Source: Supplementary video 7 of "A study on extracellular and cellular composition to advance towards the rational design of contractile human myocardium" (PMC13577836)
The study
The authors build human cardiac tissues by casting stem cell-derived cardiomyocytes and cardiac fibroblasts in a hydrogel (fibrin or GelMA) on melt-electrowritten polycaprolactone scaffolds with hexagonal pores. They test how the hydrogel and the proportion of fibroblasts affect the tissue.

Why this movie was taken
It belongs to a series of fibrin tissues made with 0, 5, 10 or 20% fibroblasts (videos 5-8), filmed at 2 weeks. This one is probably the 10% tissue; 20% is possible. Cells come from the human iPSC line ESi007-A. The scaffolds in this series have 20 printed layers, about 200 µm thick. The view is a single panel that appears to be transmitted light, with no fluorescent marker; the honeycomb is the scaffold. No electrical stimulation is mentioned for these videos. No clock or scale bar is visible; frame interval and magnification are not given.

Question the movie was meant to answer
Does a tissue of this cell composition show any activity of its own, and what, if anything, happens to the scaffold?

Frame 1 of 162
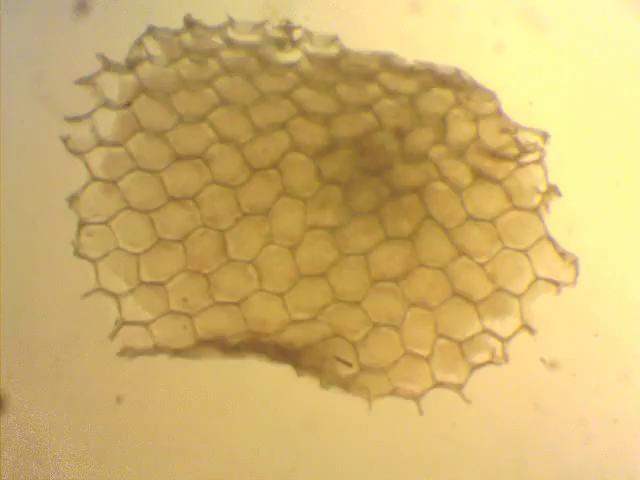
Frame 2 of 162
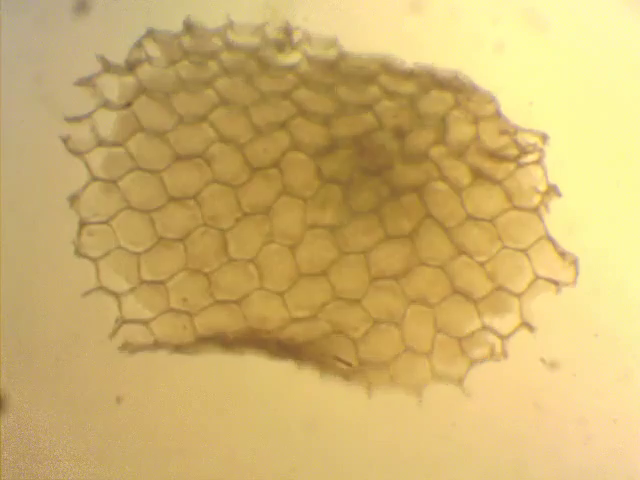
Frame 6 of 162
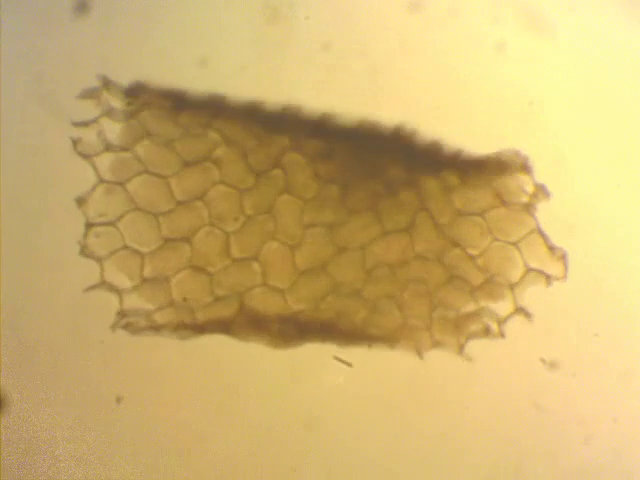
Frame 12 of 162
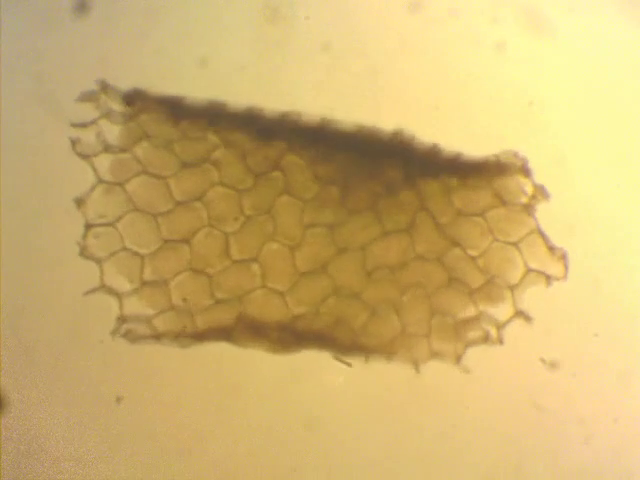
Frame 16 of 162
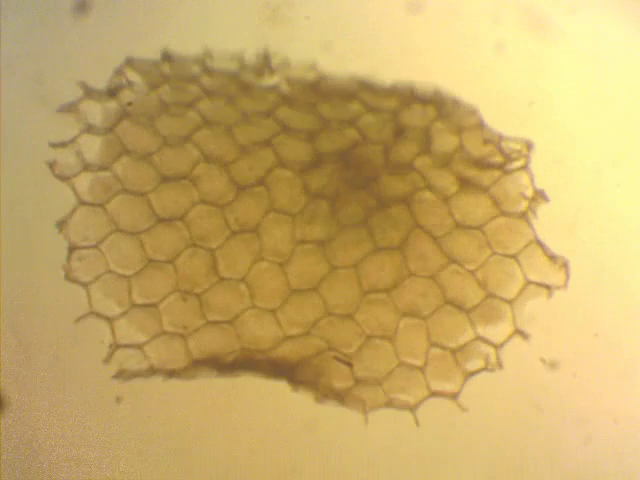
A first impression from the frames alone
The ends draw in about equally during contraction, but almost only the left end goes out during relaxation, so the tissue ratchets along. By eye, each contraction pulls the left and right cut ends inward by similar small amounts (frames 1-10, 44-52, 82-88, 129-136). On recoil the left end goes well past its earlier resting place. The right end recovers little or nothing in beats 1, 3 and 4, and about half in beat 2. The position gained is kept through every rest. Small marks that stay put in the view serve as an image reference. Symmetric pull with one-sided recoil is how an inchworm or ratchet moves. Inference: friction or adhesion at the right end differs with direction or with beat phase, for example if that end presses on the dish when unloaded and slides when lifted. A plain resting sheet would then be an unintended muscle-driven walker, and its step would report asymmetry in the tissue.

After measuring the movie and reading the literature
Beating heart patches step across the dish
In four movies, unanchored patches of lab-grown human heart tissue end nearly every beat slightly shifted and turned, so they creep step by step across the dish; a fifth patch creeps too, but not only when it beats.

This heart sheet does move itself along, but why is untested: nobody turned it, floated it or stopped its beating, and its contact with the dish cannot be seen. In 4 of 4 beats it comes to rest in a new place and stays there.

Along the left-right axis the reader was largely right. The ends draw in by 5-9 px on the left and 10-13 px on the right, near-equally in 2 of 4 beats. On recoil the left goes out 14-20 px and the right only 0.5-6 px.

In two dimensions the picture changes. The whole sheet slides as a rigid body, further down (12-16 px) than left (5-14 px) in 4 of 4 beats, and turns 0.8-2.5 degrees. The right end, seemingly stuck, slides 9-16 px downward in the same recoil, so it is not an anchored foot. Near-symmetric shortening plus a whole-body slide gives one-sided recoil by arithmetic. The downward step is made wholly in relaxation, but 14-42% of the leftward step is already made at peak contraction.

Several specks used as a reference are dirt in the optics, present in other movies. Two specks apparently peculiar to this movie hold still while visible, and so does the sheet between beats.

Of five other movies, three repeat beat-locked steps: mmc7 steps right in 10 of 10 beats and turns one way in 9 of 10; mmc8 and mmc10 shift right and turn one way in 4 of 4 and 3 of 3 intervals, with the well wall fixed. They turn opposite to the main sheet. Clean holding is not universal: mmc7 and mmc8 creep back a little at rest, and one mmc8 step reverses vertically. mmc3 makes about half its travel between beats and does not count as a repeat. mmc5 is too close up. The GelMA movies, possible weak-contraction controls, were not opened.

Best explanation (inferred): uneven dish contact, or fluid thrown by the unfolding top flap, turns each to-and-fro stroke into travel. Timing and direction of the downward step favour the flap; early leftward motion and mmc10, with no comparable flap, favour contact. Flow or tilt acting on a lifted sheet is not excluded.

The paper reports visible motion and scaffold deformation, not travel, in the passages read; no figure could be viewed. Muscle walkers using built-in asymmetry are established (PMC9417571). This is an unplanned case of a known kind, chiefly a warning that displacement in a fixed frame mixes beating with travel.

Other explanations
1. Stage, camera or dish drift. Against: main rests nearly still, two movie-specific specks fixed, walls fixed in mmc8 and mmc10. For: drift remains possible in mmc3. About 4% for main.
2. Right end held by direction- or phase-dependent friction (the reader's version). For: almost no x recoil there in 2 of 4 beats. Against: that end slides 9-16 px in y in the same recoil, and the net motion is one rigid slide and turn. About 12% as the dominant mechanism; a special case of dish contact.
3. Flap or fluid recoil. For: a large top flap unfolds within a few frames, and the whole downward step, away from the flap, falls in relaxation in 4 of 4 beats. Against: 14-42% of the leftward step precedes it; mmc10, with no comparable large flap, still steps and turns in both phases. About 35%.
4. Gravity on a tilted dish, or medium flow, acting while the sheet is partly lifted. For: explains still rests, and the between-beat movement of mmc3 could be flow. Against: sheets turn in different directions, but each well could have its own flow. About 15%, not excluded.
5. Projection or focus change from bending. Against: scale near 1 and residual about 1 px rest to rest. About 1% for the net step; it can, however, bias the contraction/relaxation split.

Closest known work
Nearest opened: PMC9417571 (passages only), muscle-powered biohybrid walkers. It says biobots are generally made asymmetric, with one leg shorter, to get net locomotion, and that foot contact angle and friction affect walking. Same: muscle contraction made into net travel on a dish through asymmetry and contact. Differs, and left as new: an unplanned, legless, spontaneously beating human cardiac sheet with a repeated slide and turn per beat.
Abstracts only: PMC10477847, magnetic sheet crawler breaking friction symmetry; PMC9243582, inchworm crawler with differential friction; PMC6895104, image correlation of beating cardiomyocyte tissue with an adaptive reference, not about travel.
From memory, not checked: cardiomyocyte muscular thin films and cardiac-cell walkers that crawl or swim.

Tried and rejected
Fixed frame-1 templates lost the left nodes (NCC 0.2-0.5, jumps between hexagons); replaced by re-templating at each rest with recoil measured independently. Folded-edge nodes (LB, B, R2 in beat 1) were inconsistent and not used. The first rigid-fit script failed. The mmc7 phase split failed in a check and was completed in a check. My first draft said nearly all of the step falls in relaxation and counted mmc3 as a clean repeat; checks overturned both. Step size alternates large-small-large-small, but four beats are too few. Most second frames are near-duplicates and there is no clock, so no speeds are given.

